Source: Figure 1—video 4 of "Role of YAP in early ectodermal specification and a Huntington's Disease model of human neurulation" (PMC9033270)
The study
The authors grow human embryonic stem cells (RUES2 line) on circular micropatterns, 500 µm across, that self-organize into neuruloids, a model of human neurulation. They follow the transcription coactivator YAP and test what Hippo-YAP signalling does in early ectoderm.

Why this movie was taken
It is the drug-treated counterpart of a movie of an untreated wild-type colony. After 3 days of neural induction (SB431542 + LDN193189), the colony receives BMP4 (with SB431542) and TRULI, an inhibitor of the Lats kinases, which phosphorylate YAP and limit its nuclear localization. One quadrant of a wild-type colony is filmed live. Green: YAP tagged with GFP at its endogenous gene, reporting the protein's level and location. Red: H2B-mCherry, marking nuclei; overlap looks yellow. Single panel, covering the first 24 h after BMP4 (day 3 to day 4). Frame interval, scale and the exact microscope used are not stated; no clock or scale bar is printed.

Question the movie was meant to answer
With Lats kinases inhibited, do the level and the location of YAP change after BMP4 is added, and if so, where in the colony and in which part of the cells?

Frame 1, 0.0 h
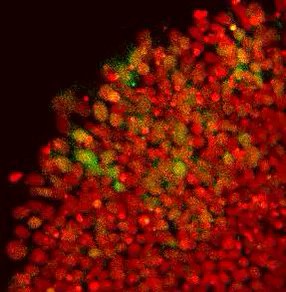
This is one quadrant of a neuruloid: human embryonic stem cells confined to a disc and held for three days under TGFβ/Activin and BMP inhibition, which drives them toward neural ectoderm. BMP4 now arrives. In related BMP4-treated stem cell discs, BMP signalling is at first uniform and then narrows to a gradient from the colony edge (PMC9106331); in neuruloids, non-neural ectoderm and neural crest later form toward the rim around a neural centre. YAP is a transcription coactivator that works with TEAD factors in the nucleus. In crowded epithelia, Lats kinases normally phosphorylate it, so it is held in the cytoplasm or degraded. TRULI removes that brake, so the movie asks whether YAP rises and enters nuclei, and whether this stays confined to the edge.

At the start, YAP-GFP is low and uneven. Many H2B-mCherry nuclei in the outer and middle colony carry modest YAP, so some is already nuclear, while the tightly packed nuclei toward the centre, and along much of one flank, show little. A few cells near the rim hold far more, and in places YAP lies between nuclei, probably in cytoplasm. The loose, rounder rim nuclei suggest less crowding there, which could weaken Hippo signalling, but YAP does not follow the edge uniformly. Overlapping cells in this thick tissue make nuclear assignment tentative. This is the baseline, probably too early to show a drug response.

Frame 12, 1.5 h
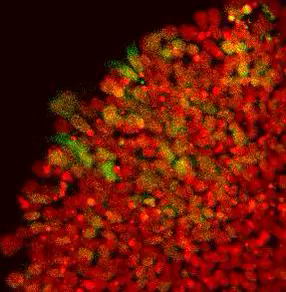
The colony has not yet made a broad YAP response. The clearest change is in the shape and position of cells at the rim. The few cells rich in YAP-GFP have become longer and narrower, lying roughly perpendicular to the edge, with YAP extending beyond their H2B-marked nuclei toward the free border. At least part of their YAP is therefore probably still cytoplasmic, so high YAP here does not mean purely nuclear YAP. These cells may be spreading or squeezing between neighbours as the loose edge rearranges.

Several nuclei near the upper rim carry somewhat more YAP than before, but cell movement and changes in focal plane could account for this. The dense centre stays low. In other settings the pathway can act quickly: a derivative of TRULI lowers YAP phosphorylation in mouse organs within 2 h (PMC9282237), and YAP can leave and re-enter nuclei within 0.5–2 h in cultured human cells (PMC7486942), whereas building up more protein should take longer. The weak response may reflect little YAP to relocate, slow drug entry, or junctional retention; these frames cannot separate them.

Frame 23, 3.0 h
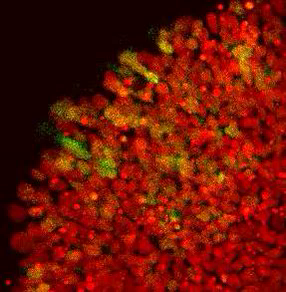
By 3 h the colony still has no broad YAP response: the packed centre remains low, and the YAP-rich cells are still scattered along the rim and in the middle zone. The change is again local. Deeper in the colony, beads bright for both YAP and H2B appeared by 2 h and regrouped by 2.5 h, then faded; this is probably a dying cell breaking up, so their brightness does not report Lats inhibition.

In the pair of upper-rim cells, the YAP-only tips facing the free border have shrunk. One elongated, club-shaped profile there, with a broad outer end and a narrow inward end, now carries YAP together with H2B along most of its length, and a neighbour farther along the rim looks similar. This could be YAP entering nuclei as Lats is inhibited, but a nucleus moving into the protruding part of its cell, two overlapping cells, or a shift in focal plane would look the same.

The strongest YAP cell lower on the rim argues against a uniform switch, because much of its signal still lacks matching H2B. Rim cells probably differ in their starting YAP and in how they retain it, while continuing to rearrange.

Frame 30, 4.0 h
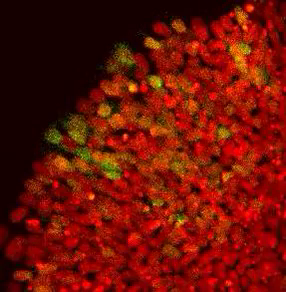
At 4 h the colony still shows no broad YAP rise: the packed centre stays low and the middle zone is no higher than before. The rim cells keep rearranging, and two elongated YAP-rich profiles have come apart. The club-shaped one separated within about half an hour into a broad, dimmer part at the free border and a compact, rounded inner cell carrying both YAP and H2B. It was therefore probably two overlapping cells, which weakens my earlier suggestion that YAP was entering one nucleus. Division is possible, but no condensed chromosomes are clear.

The strongest YAP cell lower on the rim first stretched into a thin strand. In its place are now a rounded outer body, where YAP partly overlaps H2B, and a separate inner patch with less H2B. YAP may be more nuclear in that outer body, but a nucleus moving into focus would look the same. So far, the neighbourhood of YAP-rich cells is changing more clearly than the YAP level itself.

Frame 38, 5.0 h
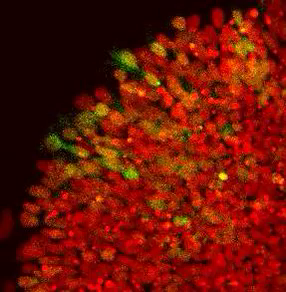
The rim cells keep remodelling while the colony as a whole still has not raised YAP: the packed centre stays low. The upper-rim cell at the free border lengthened within half an hour, and a thin YAP-GFP process extended from its inner end toward the compact cell behind it. By 5 h its YAP overlaps an H2B-marked nucleus but also fills the surrounding cell body and tail, so this cell holds YAP in both compartments. A similar strand appears lower on the rim. The 4 h separation of the upper pair was therefore incomplete or partly a focus effect; they may be neighbours in contact or recently divided sisters.

Such inward-pointing shapes fit cells spanning a thick epithelium, or cells migrating; the interval is too short to choose. Deeper in, a small body bright for both YAP and H2B appeared by 4.5 h and became rounder. Its compactness suggests a dying cell more than Lats inhibition, though a rounded mitotic cell is possible.

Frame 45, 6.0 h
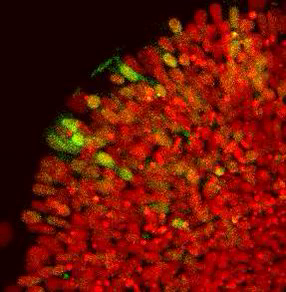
A YAP-rich cell on the lower rim appears to have divided. By 5.7 h it was broad and rounded, with H2B condensed into a bar and YAP-GFP filling the cytoplasm around it, as expected at metaphase, when YAP is excluded from condensed chromosomes in other human cells (PMC7486942). By 6.0 h two compact bodies carrying YAP and some H2B lie on either side of the bar's former plane, still within a YAP-filled area. They are probably daughter nuclei regaining YAP as their envelopes re-form. That return follows mitosis, so it is not by itself evidence of Lats inhibition, and overlapping neighbours could contribute.

The upper-rim cell first forked at its outer end, then within about half an hour extended a thin, bent YAP-filled process past the free border, while its inner tail still reaches the compact cell behind. It is probably probing the margin, and it clearly retains cytoplasmic YAP.

The small bright body deeper in has dimmed, which fits a dying cell or one leaving focus. The packed centre remains low, so there is still no colony-wide YAP rise.

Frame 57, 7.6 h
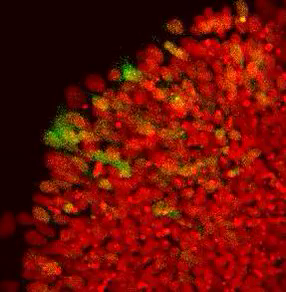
The YAP-rich rim cells are rearranging their cell bodies and nuclei, but they are not moving YAP steadily into nuclei. The upper-rim cell pulled back its outer process by 6.5 h, then lost its visible inward tail and became compact by 7.1 h, leaving only a short YAP fringe at the free border. The process was therefore a brief protrusion, not lasting outgrowth.

A neighbour farther along the rim had a YAP cap on its outer side at 6.5 h. By 7.1 h its H2B-marked nucleus was long, narrow and closer to the border, probably squeezed or pulled into that protrusion. YAP now overlaps this nucleus, but nuclear movement explains that without new import.

In the lower-rim pair that probably divided, the two compact YAP bodies have given way to a diffuse area. This does not show that the daughters lost nuclear YAP, because at 7.6 h YAP is dimmer by about a quarter across the whole field, centre included, and the nuclei are slightly less sharp: the plane of focus has probably shifted. The packed centre remains low.

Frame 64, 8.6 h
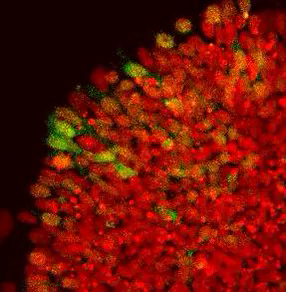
The YAP-rich outer cells again show YAP coinciding with nuclei, but this is mostly a return to the pattern before the dim 7.6 h view rather than the start of a drug response: averaged over the rim and the zone behind it, YAP is close to its 7.1 h level. In the lower-rim pair, two adjacent elongated bodies are distinct by 8.2 h and persist at 8.6 h, with YAP overlapping weak H2B, so the daughters of the probable division may well have kept nuclear YAP. Just inward, the YAP-rich strand has become two separate bodies, also partly matching H2B, so it was probably two cells end to end.

The upper-rim cell again extended an outer process and an inner tail by 8.2 h, then mostly withdrew the outer one. YAP now overlaps its oval nucleus but still fills the tail. Several rounded nuclei farther along the rim carry clear YAP. The packed centre remains low.

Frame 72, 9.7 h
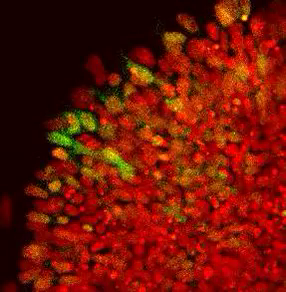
The YAP-rich rim cells keep changing shape and contacts, and YAP still sits in both compartments. By 9.1 h the two cells just inward of the lower rim had joined into a dumbbell, and by 9.7 h they form one continuous YAP-filled rod with H2B strongest toward its outer end. They may be neighbours pressed together, but a single stretched cell is possible again, so my 8.6 h reading of two cells is less secure.

In the lower-rim cluster, one cell narrowed into a spindle with an inward tail, where YAP outweighs H2B. Beside it, YAP surrounds as well as overlaps two nuclei, so nuclear import there is incomplete. The upper-rim cell re-extended its outer process by 9.1 h and still holds it at 9.7 h, with YAP over its nucleus and in both ends.

More rim nuclei down the flank now lie lengthwise across the edge, several with modest YAP, which fits radial stretching. Focal drift may contribute. The packed centre stays low, so a colony-wide Lats-inhibition response is still not evident.

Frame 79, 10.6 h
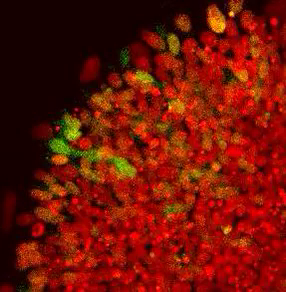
The rim cells are still reshaping, and YAP is becoming clearly nuclear in some of them while others keep it largely cytoplasmic. Along the upper rim, two oval nuclei now carry YAP across most of their H2B outline. One has YAP without H2B just beyond it, probably cytoplasm at the free border.

The long-followed upper-rim cell has shortened its body. By 10.1 h an H2B-rich, YAP-poor nucleus lies beside it, so some overlap I assigned to this cell probably came from a neighbour. A YAP patch beyond the border is now separate and rounder by 10.6 h; it may be a process tip with an out-of-focus neck, or a shed fragment.

Lower down, the rod has become a bulb joined by a thin YAP strand to the outermost cell. A compact H2B bar with nearby specks appeared at the rim by 10.1 h and was gone by 10.6 h, fitting mitosis or death. The packed centre remains low.

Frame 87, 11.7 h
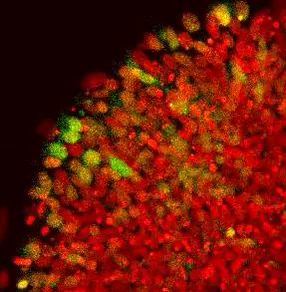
The outer colony is starting to raise its YAP, for the first time in this movie. By 11.7 h, YAP averaged along the lower flank is about 1.6 times its 10.6 h level, and along the rim as a whole about 1.3 times. The packed centre brightens slightly in the same image, so part of this step may be focus. A rise this late fits new YAP accumulating better than existing YAP simply relocating.

YAP is clearly nuclear in more of the YAP-rich outer cells, although cytoplasmic YAP remains. In the lower-rim cluster, the irregular YAP mass resolved by 11.2 h into two rounded bodies that persist at 11.7 h. YAP overlaps H2B in both, with a YAP fringe toward the free border. Just inward, the strand thinned and disappeared, leaving a round nucleus filled with YAP and a separate elongated cell where YAP still outweighs H2B. The rod was therefore probably several cells in contact.

The upper-rim patch was a process tip, not a shed fragment: by 11.2 h a neck joined it to the cell, and by 11.7 h the process had shortened. A compact body rich in YAP and H2B on the lower flank may be dying or mitotic.

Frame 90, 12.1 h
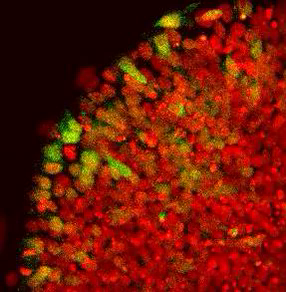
The outer colony keeps the higher YAP it gained by 11.7 h, with the lower flank slightly higher again, while YAP in the YAP-rich cells still sits in both nucleus and cytoplasm. At the upper margin, a cell with YAP over its nucleus now lies along the free border, with YAP-only cytoplasm pointed at one end and a faint strip beyond the other, and a neighbouring nucleus is flattened the same way. They may be spreading along the edge, where lower crowding could favour nuclear YAP. The long-followed cell is now a YAP-filled spindle with weaker H2B. An H2B-rich neighbour lies beside it, so some of its apparent nuclear YAP probably came from overlap.

In the lower-rim cluster, one body keeps strong YAP over H2B beneath a cytoplasmic cap, while another has dimmed; the nuclear pattern at 11.7 h is therefore not uniformly sustained. Views half an hour apart hide how fast these cells moved. Small YAP-bright bodies deeper in are probably dying cells or fragments. The packed centre remains low.

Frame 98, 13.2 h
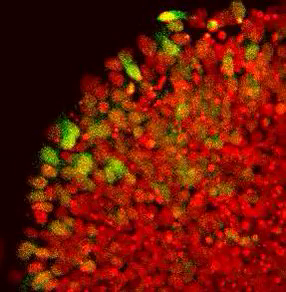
The YAP-rich rim cells are still reshaping without moving YAP wholly into nuclei, and the outer colony holds its raised YAP without gaining more. The cell lying along the upper margin flattened further by 12.7 h. Of the YAP-only cytoplasm it had at both ends, only the trail along the border from one end remains, beside a nucleus that keeps strong YAP. It is probably a spread cell that has withdrawn one end. Its neighbour did not keep spreading: the flattened nucleus became a compact body bright for YAP and H2B by 12.7 h, then smaller by 13.2 h. This suggests a dying cell, so its YAP overlap is weak evidence for nuclear import.

The long-followed spindle formed an inner bulb on a thin neck, then became a spindle again. Near the lower rim, the inward spindle shortened and broadened, with YAP both over and beside H2B; it has probably retracted, though pre-mitotic rounding is possible. In the middle zone, one YAP patch beside a nucleus now overlaps it, possibly through a focus change. The packed centre remains low.

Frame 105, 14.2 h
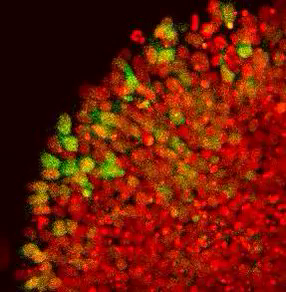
The YAP-rich cells keep changing shape while rim cells divide, and modest YAP is spreading inward: the zone just behind the rim averages about 1.2 times its 13.2 h level, with little change at the packed centre. At the upper margin, the flattened cell rounded up by 13.9 h, so its spreading along the border was temporary. By 14.2 h its YAP borders an H2B-rich neighbour. Nearby, a YAP-poor cell showed an H2B ring at 13.9 h and a straight bar at 14.2 h, which fits chromosomes passing from a prometaphase ring to a metaphase plate. A clumped H2B body lying just outside the border is more likely a shed, dying cell.

On the lower rim, the largest YAP-rich cell lengthened and then resolved into two bodies, with YAP over H2B in both; these were probably overlapping cells, as no metaphase was seen. The cell inward of them put out pointed, YAP-filled extensions, so my suggestion of pre-mitotic rounding was probably wrong. One cell behind the upper rim became compact, with strong YAP over its nucleus. YAP thus stays split between compartments.

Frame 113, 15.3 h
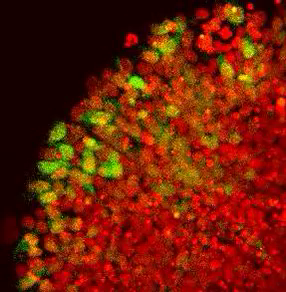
The outer colony is accumulating YAP. At 15.3 h the rim averages about twice its 0 h level, the zone behind it about 1.7 times and the once YAP-poor lower flank about four times, while the packed centre is only slightly brighter. A rise across many cells points to more YAP protein, although rounding also concentrates what single cells hold.

The long-followed upper-rim spindle shortened by 14.7 h and is a compact oval at 15.3 h, uniformly bright for YAP-GFP with little H2B visible. This may be retraction or rounding before division; without a clear nucleus, it cannot be called nuclear import. The pointed cell inward of the lower rim likewise drew in its extensions. Beside it, YAP surrounds an H2B-marked nucleus at both ends, so cytoplasmic YAP persists, and a YAP-only fringe now projects from the lower flank.

The metaphase plate at the upper margin was gone by 14.7 h, fitting anaphase, although I cannot trace its daughters. The clumped body outside the border persists, which supports a shed, dying cell.

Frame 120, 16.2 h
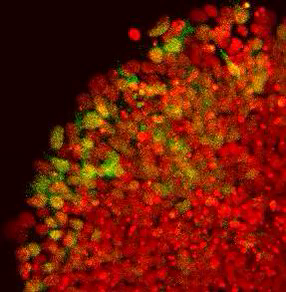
The YAP-rich outer cells are changing shape again. YAP looks weaker at 16.2 h than at 15.8 h everywhere, by about a fifth overall and including the packed centre, while H2B keeps its level. A loss in all cells at once is probably a shift of focus or detection, not cells shedding YAP, so the outer rise is not necessarily reversing.

The long-followed upper-rim cell, a compact oval at 15.3 h, flattened by 15.8 h into a YAP-filled arc with little H2B. By 16.2 h it is a smaller body with a thin process toward the free border. No chromosome plate appeared, so its rounding was probably temporary retraction rather than preparation for division.

Farther along and behind the rim, a cell rounded up with YAP over its nucleus, then stretched into a YAP-rich process pointing outward from a tapered nucleus that still carries YAP. On the lower flank, the YAP fringe is no longer visible, leaving several nuclei with modest YAP. The clumped body outside the border became compact and smooth, supporting a dying cell. The packed centre remains low.

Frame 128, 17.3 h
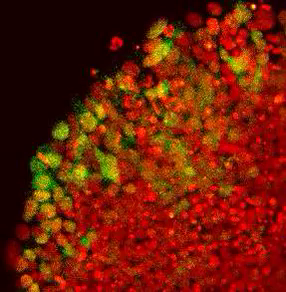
YAP coincides with nuclei in many cells of the outer and middle colony, while the packed centre remains low, so the rise is regional. The jump from 16.2 to 16.8 h is largely recovery from the dim 16.2 h view; compared with 15.3 h, the zone behind the rim is at a similar level at 17.3 h. Along the lower flank, a row of rounded nuclei carries modest YAP.

In the lower-rim cluster, a cell has rounded up with a YAP ring around its nucleus, and nearby YAP flanks a narrow H2B bar, probably a metaphase plate. The ringed cell may also be entering division, when YAP leaves the chromosomes in other human cells (PMC7486942), so its ring need not mean cytoplasmic retention under TRULI. An elongated rim cell rounded up with YAP across its nucleus. The cell farther along behind the rim thickened its outward process and still keeps it. The long-followed upper-rim cell can no longer be picked out.

The body outside the border hollowed and then became clumped, strengthening the case for cell death.

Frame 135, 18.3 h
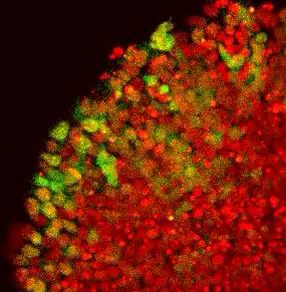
The YAP rise in the outer and middle colony holds and strengthens only slightly. Modest YAP lies over many nuclei and the packed centre stays low, so 18 h under Lats inhibition has not produced a uniform rise.

At the lower rim, two cells have probably divided. The metaphase plate was gone by 18.0 h, with smaller YAP-bearing bodies nearby. The rounded cell with a YAP ring gave way at the same time to two compact YAP-rich bodies inside a YAP-filled area, the pattern expected of daughter nuclei taking YAP back up, although no plate was caught. By 18.3 h they form an irregular area with little H2B. A new narrow H2B bar crosses a rounded, YAP-bearing cell just inward, probably another metaphase.

Behind the upper rim, two YAP-bearing cells shrank by 18.0 h into small bodies. One is now a compact bead with little H2B, which suggests a dying cell or fragment; its brightness is therefore weak evidence for more YAP. At the upper margin, a large YAP-rich body emerged from the cluster of cells there, perhaps two cells overlapping. The inward spindle narrowed and stayed richer in YAP than H2B.

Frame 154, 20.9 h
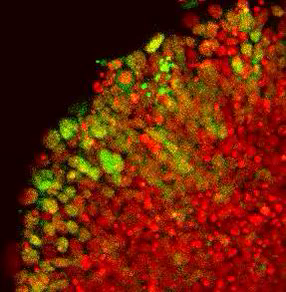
Cell death behind the upper rim is now the clearest local change. The two compact YAP-rich bodies persisted to 19.6 h; the inner one then broke up by 20.5 h and the outer by 20.9 h, leaving scattered beads with little H2B. This strongly supports apoptosis-like fragmentation, so their brightness says little about Lats inhibition.

Nearby, a cell shows a YAP ring around a rounded H2B-marked nucleus by 20.5 h, sharper at 20.9 h. Its YAP may still be cytoplasmic despite TRULI, though early mitosis or a neighbour wrapped around it could look similar.

The large body at the upper margin resolved into a bright outer oval and a dimmer inner body, so it was probably two overlapping cells; YAP and H2B coincide throughout the oval. The inward spindle shortened into a broad, YAP-rich body, and the metaphase bar beside it was gone by 19.1 h. More rounded lower-flank nuclei carry YAP. In the middle zone, YAP now lies in long slanting streaks, probably stretched cells or nuclei, and the level there is still creeping up, while the packed centre remains low.

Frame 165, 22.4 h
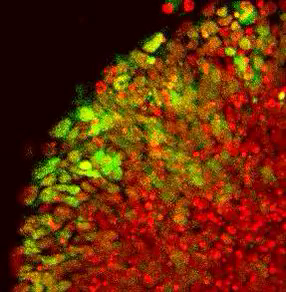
The outer cells now hold YAP more widely and mostly over nuclei, and the whole quadrant carries roughly 1.3 times the YAP it had at 20.9 h; the packed centre stays low. Lats inhibition could contribute, but BMP4 alone could raise YAP in the same outer region. On the lower flank, nuclei that were round at 22.1 h lie elongated across the edge by 22.4 h with YAP still over H2B. They were probably squeezed or pulled radially, though so abrupt a change could include a focus shift.

In the lower-rim cluster, the paired YAP-rich cells compacted by 21.4 h and were two bright bodies at 22.1 h; one has since flattened. Division is possible, but no plate was seen. The broad body inward became lobed around an H2B-marked area, so it is probably several cells.

The YAP-ringed nucleus narrowed to a bar by 22.1 h, then gave way to a small YAP- and H2B-bearing ring. This favours mitosis, weakening my 20.9 h reading of cytoplasmic retention. Most apoptotic beads nearby have disappeared, perhaps engulfed by neighbours.

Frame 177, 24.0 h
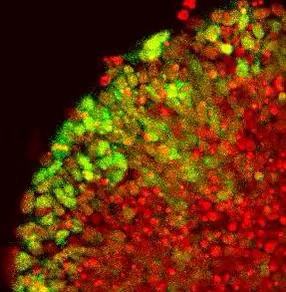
By 24 h the colony has a more continuous outer band of YAP-rich cells, nearly four times the 0 h level along the rim, while the packed centre stays low. YAP overlaps many H2B-marked nuclei in the band and fills gaps between some, so it is higher than at baseline but not exclusively nuclear. The middle zone keeps slanting YAP streaks, probably elongated cells or nuclei, and has brightened with the band. An untreated colony filmed in the same way also forms a YAP-rich rim by 24 h, so the band is probably mainly a response to BMP4 and the edge; what TRULI adds cannot be read from this colony alone.

At the lower rim, a narrow H2B bar flanked by YAP appears at 24 h, probably a metaphase plate. The broad body inward resolves into an arc of several YAP-rich cells, supporting the 22.4 h reading. The bright oval at the upper margin has merged with its inner neighbour into a lobed, YAP-filled body, probably two cells. The small YAP- and H2B-bearing ring was gone by 22.9 h, with no traceable daughters, leaving mitosis unconfirmed.

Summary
In this neural-induced colony, BMP4 signalling is expected to be strongest toward the rim, while Lats kinases normally restrain YAP by phosphorylation. TRULI should release that restraint. At 0 h, YAP-GFP was low and patchy: some outer and middle nuclei carried it, a few cells held much more, and the packed centre and lower flank had little. For about 11 h the colony-wide level barely changed, while YAP-rich rim cells extended and withdrew processes and at least one probably divided (5.7–6.0 h). From about 11.7 h YAP climbed in the outer colony, first along the rim and lower flank, then in the zone behind; by 15.3 h the rim was about twice its 0 h level, and by 24 h nearly four times. Some YAP-rich cells fragmented by 20.9 h, probably by apoptosis. By 24 h a nearly continuous YAP-rich outer band had formed, with weaker streaks in the middle zone and a low centre. Such slow, regional change suggests that YAP accumulated as outer cells changed state, rather than simply relocating everywhere when Lats was inhibited.

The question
Partly answered. YAP level rises after BMP4 plus TRULI, mainly in the outer colony, about threefold in the zone behind the rim, and little at the packed centre. More nuclei carry it: about 45% of detected rim nuclei exceed a fixed YAP level in the first hours and about 90% in the last. The nuclear share does not rise: YAP-bearing rim nuclei are about 2.0 times as bright as the gaps beside them at first and 1.7 times at the end, so YAP around nuclei rises too. One untreated colony filmed the same way also gains a YAP-rich rim, starting at about the same time, so this rise cannot be credited to TRULI. The treated colony does look different in two ways at the end: YAP reaches farther inward, and fewer YAP-bearing rim nuclei have YAP mostly outside them (about 2% against 7%). The first difference was already present at 0 h, display settings may differ, and there is one colony of each, so both are hints. Some rings of YAP around nuclei preceded division and do not show retention. Thick, overlapping tissue and occasional dim images (7.6 and 16.2 h) limit cell-by-cell claims.

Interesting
1. YAP rose only after about 11 h, although a TRULI derivative lowers YAP phosphorylation in mouse organs within 2 h (PMC9282237). An untreated colony shows a similar delay, so BMP4-driven fate change, new synthesis or greater stability may set the timing. The delay is fairly secure; its cause is a guess. Test with TRULI or BMP4 alone, phospho-YAP blots, YAP mRNA and protein-turnover measurements.

2. The lower flank, nearly YAP-poor at 0 h, began to gain by 11.7 h and joined the band by 24 h. Cells there may have switched YAP on, or YAP-rich cells may have divided or migrated in. I am confident of the gain, not of its source. Test with sparse photoconvertible labelling, three-dimensional tracking and TFAP2A or SOX10 staining.

3. YAP-rich rim cells repeatedly protruded and retracted, and some behind the rim fragmented. High YAP may promote motility, or being at a free edge may cause both; the deaths may be unrelated. Protrusion is moderately secure, a link to YAP weak. Test with a membrane marker, mosaic YAP knockdown, TEAD inhibition and a caspase reporter, compared with YAP-poor neighbours.

